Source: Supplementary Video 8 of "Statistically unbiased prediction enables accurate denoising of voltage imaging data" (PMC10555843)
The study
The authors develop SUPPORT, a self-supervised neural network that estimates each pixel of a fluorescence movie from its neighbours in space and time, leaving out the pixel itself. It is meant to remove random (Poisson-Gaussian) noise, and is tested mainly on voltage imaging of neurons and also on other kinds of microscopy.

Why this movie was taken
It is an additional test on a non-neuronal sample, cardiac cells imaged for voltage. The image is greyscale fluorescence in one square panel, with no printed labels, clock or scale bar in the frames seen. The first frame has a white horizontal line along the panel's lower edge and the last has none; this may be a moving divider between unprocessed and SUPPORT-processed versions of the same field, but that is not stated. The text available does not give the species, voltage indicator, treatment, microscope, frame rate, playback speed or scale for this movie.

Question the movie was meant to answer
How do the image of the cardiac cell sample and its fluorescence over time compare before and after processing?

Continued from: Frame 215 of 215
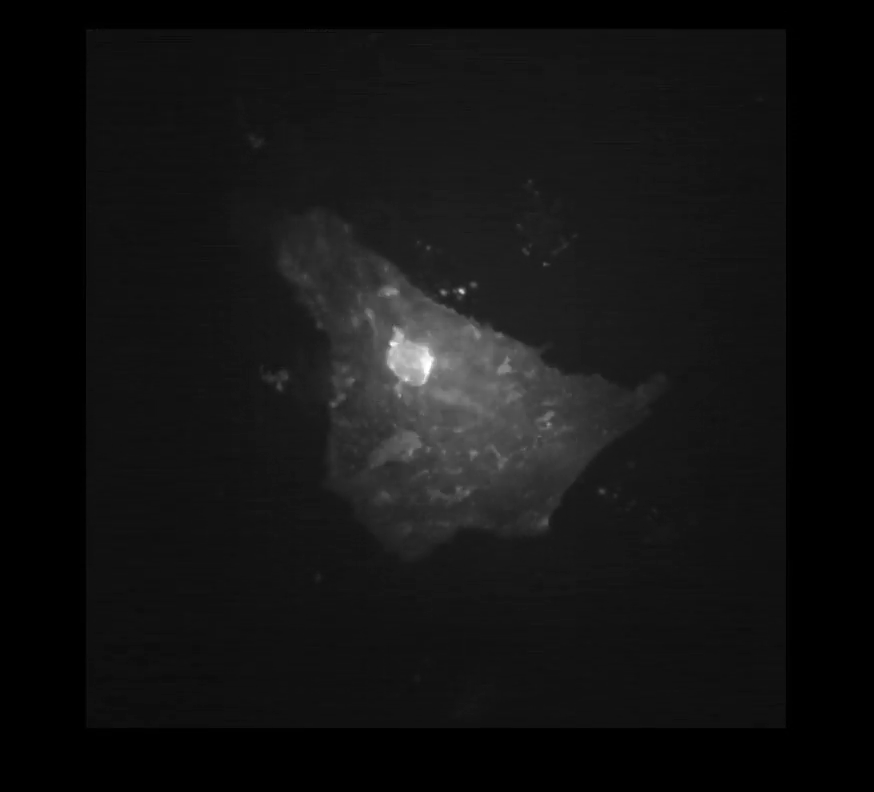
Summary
A single labelled cardiac cell cycles between a depolarised plateau and rest, and its membrane indicator very probably brightens on depolarisation. The cell starts on a sagging plateau, and its steep dimming near frame 21 ends a beat already under way. Upstrokes follow at frames 62, 138 and 214, with steep repolarisations near 98 and 174, giving a 76-frame cycle of about 36 frames depolarised and 40 at rest. The movie ends during the third upstroke.

The sheet brightens from narrow end to broad corners together, by about 65 to 90% in all, as expected of one electrically continuous membrane. In cardiomyocytes generally, sodium or calcium current drives the upstroke, L-type calcium current holds the plateau, and potassium currents restore rest; the slow sag and steeper fall of each beat fit that handover. In every rest the membrane then brightens slowly, by about 8% of the beat's swing, until the next upstroke. Contraction follows each complete upstroke by a few frames: margins move inward, then the far corner swings outward and nearby folds shift by up to 2% of the cell's length, returning 8 to 10 frames after repolarisation. Without a frame rate, none of this converts to milliseconds.

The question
The movie answers most of this, if the divider separates raw from processed views, as the loss of grain strongly suggests. For the image, fine grain in the broad side falls about sixfold between frames 2 to 8 and frames 78 to 84, the same phase of the beat, and the processed view shows puncta, an uneven nuclear border and tiny margin protrusions. For fluorescence over time, both views rise and fall in the same frames. The same regions seen raw and later processed keep nearly the same resting and plateau brightness, within a few percent, so average amplitude is preserved. The processed onset at frame 214 shows no early leak. The two views never show one region at the same moment, so upstroke speed and the finest texture can't be compared strictly.

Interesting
The resting membrane climbs slowly before every beat. This looks like a pacemaker ramp, as in hiPSC cardiomyocytes, whose low inward-rectifier current leaves them automatic (PMC6990378). I lean moderately toward automaticity, in this cell or in coupled neighbours, over external pacing; a slow tail in the indicator's response could imitate the ramp. Patch-clamping while imaging, then blocking HCN channels with ivabradine, would test it.

Specks outside the cell move with each beat, in different directions on different sides, and the far corner swings outward after first moving in. The cell probably sits among unlabelled beating cells or on a compliant layer that they pull. I am fairly confident of the movement, less so of its source. Brightfield imaging for neighbours, and blebbistatin with beads in the substrate, would separate the two and should abolish the movement but not the beats.

The nuclear region brightens by about as large a fraction as the sheet or more, while its adjoining clump changes only about half as much. Most of its light is therefore probably surface membrane over and under the nucleus, with steadier internal indicator mainly in the clump. Confocal sections with ER and Golgi markers would separate these pools.

